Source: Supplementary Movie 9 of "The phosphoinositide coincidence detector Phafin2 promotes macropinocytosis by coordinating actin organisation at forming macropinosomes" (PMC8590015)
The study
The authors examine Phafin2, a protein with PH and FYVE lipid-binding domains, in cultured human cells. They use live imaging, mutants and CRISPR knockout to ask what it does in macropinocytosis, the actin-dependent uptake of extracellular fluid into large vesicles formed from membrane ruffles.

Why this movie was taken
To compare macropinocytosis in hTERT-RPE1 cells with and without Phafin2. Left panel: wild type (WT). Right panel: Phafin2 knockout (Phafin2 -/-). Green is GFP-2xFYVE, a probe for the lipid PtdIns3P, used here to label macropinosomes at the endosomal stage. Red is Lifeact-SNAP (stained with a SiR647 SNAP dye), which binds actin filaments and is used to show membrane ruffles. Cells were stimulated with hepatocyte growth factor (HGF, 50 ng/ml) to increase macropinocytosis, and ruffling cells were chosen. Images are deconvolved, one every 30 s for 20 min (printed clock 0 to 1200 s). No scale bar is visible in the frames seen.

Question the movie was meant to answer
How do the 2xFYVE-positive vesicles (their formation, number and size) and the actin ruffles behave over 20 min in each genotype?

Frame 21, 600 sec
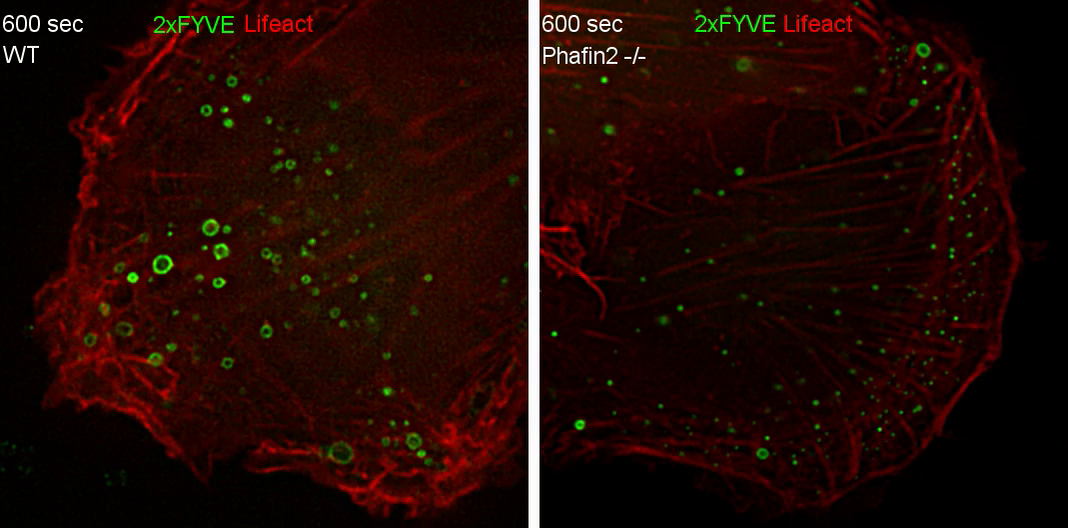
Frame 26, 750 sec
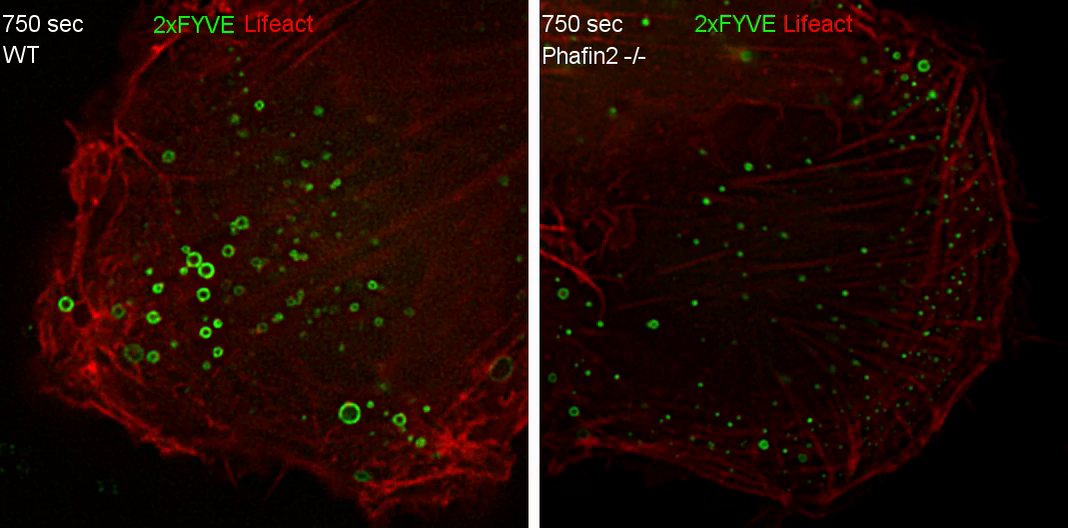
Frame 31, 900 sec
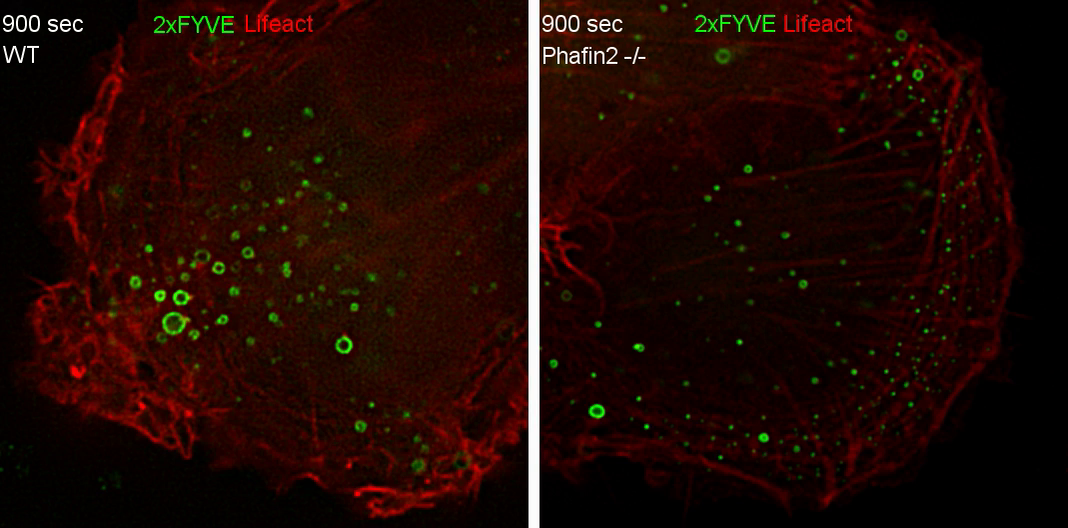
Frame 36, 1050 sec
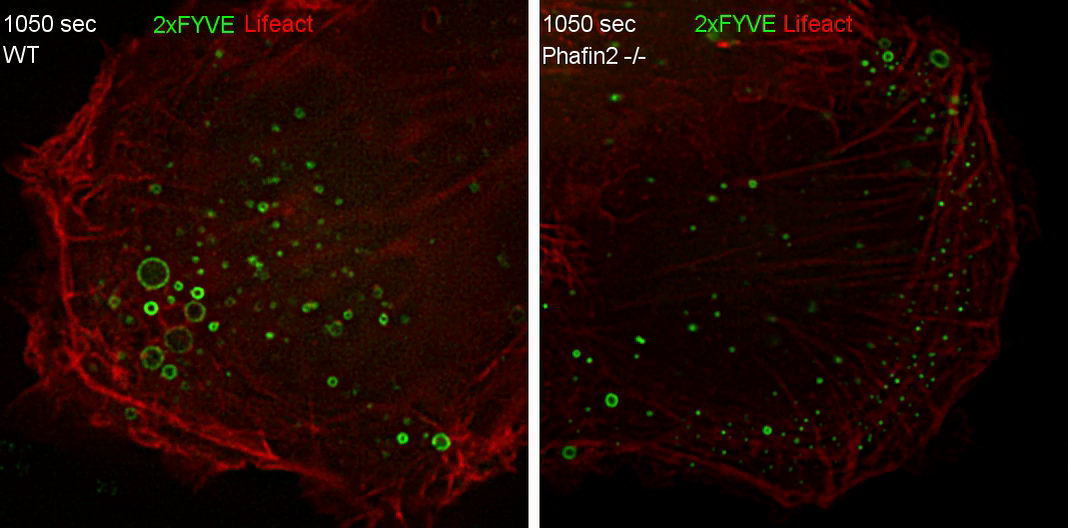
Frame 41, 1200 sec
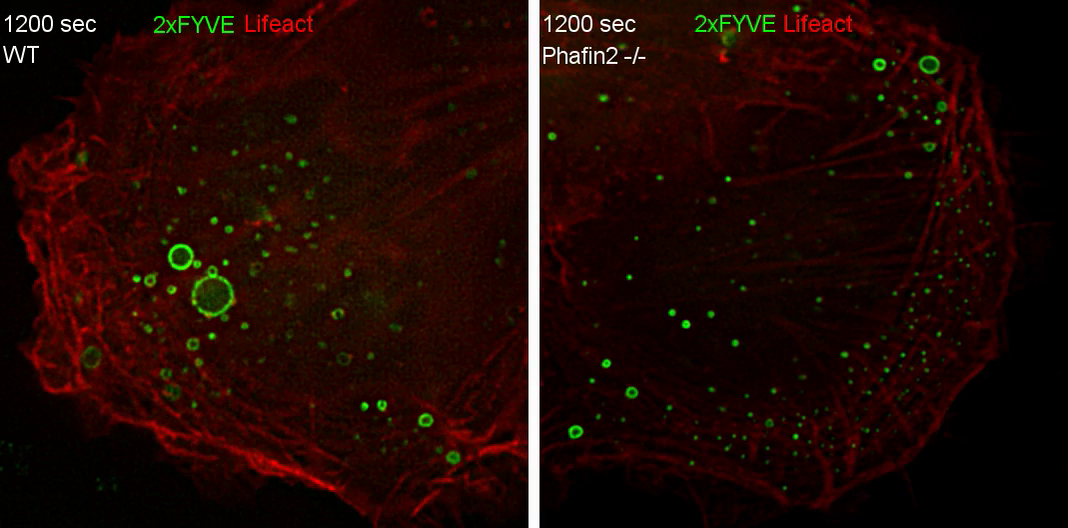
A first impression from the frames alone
The brighter fusion partner seems to deflate into the larger one, leaving its PtdIns3P at one pole and then a beaded rim. At 1080 s a smaller bright ring lies beside a larger weaker one. At 1110 s there is one lobed vacuole whose bright signal is confined to a small, curled patch where the bright partner was. By 1140 s the vacuole is round, and by 1200 s its rim carries discrete bright beads. A smaller vacuole emptying into a larger, slacker one would leave excess membrane as a crumpled or tubular patch. The beads could be remnants of that patch, docked endosomes or retrieval sites. A smooth dilution of PtdIns3P over the rim would not give this pattern, but the collapse itself falls between frames.

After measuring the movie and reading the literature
Two uptake vesicles merge; lipid probe quickly spreads
In one event in one normal human cell, two fluid-uptake vesicles seem to merge into one odd-shaped vesicle with two small bright spots near where the brighter one was, but most of the lipid-probe signal is already spread around it, and the later "beads" follow a second apparent merger that the first reader did not see.

Macropinosomes that have gained PtdIns3P commonly fuse when they touch. The first reader saw one merger in the wild-type cell and proposed that the brighter partner emptied into the larger, leaving its lipid as a crumpled patch that later became beads.

What could not be tested comes first. The moment of merger lies between 30 s frames, there is no membrane or lumen marker and no volume, and spots cannot be tracked into beads. My bead-persistence test failed its own control, so it says nothing. This is one event in one cell.

The merger itself is probable. At 1080 s a small bright ring lies beside a larger weaker one; at 1110 s one lobed vacuole replaces both; at 1140 s it is round. The field is steady.

The details change the reading. The 'patch' is two clipped spots 14 px apart, holding about 12% of the vacuole's green signal by threshold, a lower bound. The vacuole total, 88.2k, matches the parents' 88.3k. Most probe therefore seems already spread. The spots lie on an arc of 7.8 px radius, near the old ring's 8.6.

Between 1140 and 1170 s a second dim vacuole touching the round one disappears, while the round one grows from 801 to 1354 px2. The reader's stills omitted that frame. The rim is only modestly uneven, overlapping one control ring, and small vesicles touch it. A second merger thus separates patch from beads.

In Supplementary Movie 2, at 5 s intervals, one brighter small ring joins a dimmer large one; the rim is intermediate one frame later and the pear rounds over 20 s, brightest where it touches a neighbour. A second merger in Movie 15 was judged by eye. Neither of these two leaves a crumpled remnant. Both use Phafin2-GFP, so the probe differs.

Several measurements go against a simple two-vesicle merger. Area at 1110 s is 1.74 times the parents' sum, against 1.11 in Movie 2. The spots outshine the old ring's mean rim. The small ring's signal had swung threefold earlier, so the matching totals may be luck. A third vesicle, flattening or overlap is possible.

The spots may be touching endosomes or the actin-rich tubulating subdomains known on these vesicles. Lifeact beside them is high, but red is displaced 1.7 px rightwards on average.

The source paper reports ready fusion at this stage, and I viewed its Fig. 5 for this experiment. I judge an ordinary fusion the best reading; the deflation-to-beads mechanism is not supported.

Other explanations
Event as a whole. 
1. First reader's deflation with crumpled remnant becoming beads, about 5%. For: two bright spots near B's outer wall. Against: most signal lies elsewhere, the spots fit B's radius, a second merger intervenes. Not tested: spot-to-bead tracking, impossible at 30 s. 
2. Overlap of separate vesicles without fusion, about 10%. For: one viewing plane, no volume. Against: one continuous rim, then one round ring. 
3. A third vacuole also joined, about 25% (counted inside the best explanation). For: 1.74-fold area; an actin-ringed, probe-negative hole beside B at frame 36. Against: no dark hole in the added footprint at 37 (red 45.6; cytoplasm 44; inside B 20). 
Identity of the two spots, separately. 
4. Small endosomes touching the vacuole, about 45%. For: many such vesicles in adjacent frames. Against: neither spot was resolved as a separate vesicle at 37. 
5. Actin-rich tubulating subdomains, about 25%. For: red beside the spots reaches 139-155; published in these cells. Against: mean red lies 1.7 px to the right over 1,810 green spots, and other rings reach 136-145, so misregistration or crosstalk is not excluded. 
6. Unmixed old wall of B or excess membrane, about 30%. For: position. Against: two discrete spots, and mixing was largely complete within 5 s in Movie 2.

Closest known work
Nearest: PMC8590015 (opened; source): fusion of touching endosomal-stage macropinosomes in the same cells. Left over: probe mixing and shape relaxation after fusion, for which this movie gives one unresolved event. 
PMC8325962 (opened by passages; RPE1, HGF, 2xFYVE): actin-, retromer- and JIP4-bearing tubulating subdomains on PtdIns3P-positive macropinosomes; matches one candidate for the spots, not linked there to fusion in passages read. 
PMC9203271 (opened by passages; macrophages): osmotic shrinkage precedes tubular budding; concerns a shrinking macropinosome, not a fusion partner. 
PMC9630563, PMC3380866, PMC6028553 (not opened, search text only): vacuole fragmentation into tubules; actin/WASH endosomal domains.

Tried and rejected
Deflation into a crumpled pole patch (not supported: signal budget and spot arc). Patch becoming beads (not supported: intervening second merger; not directly tracked). Bead persistence test (failed its own control, so no use). Actin as proof of retrieval domains (not accepted: right-shifted red on other rings). Dark third vacuole at frame 37 (not seen). Area and volume budgets from one plane (inconclusive, and partly against a simple two-vesicle merger). Traces that caught neighbours (dim partner at 39; tips on B) not relied on, B's area being slightly affected. Side lead not followed: B lost about 70% of its signal at frame 36 and recovered; focus not excluded.

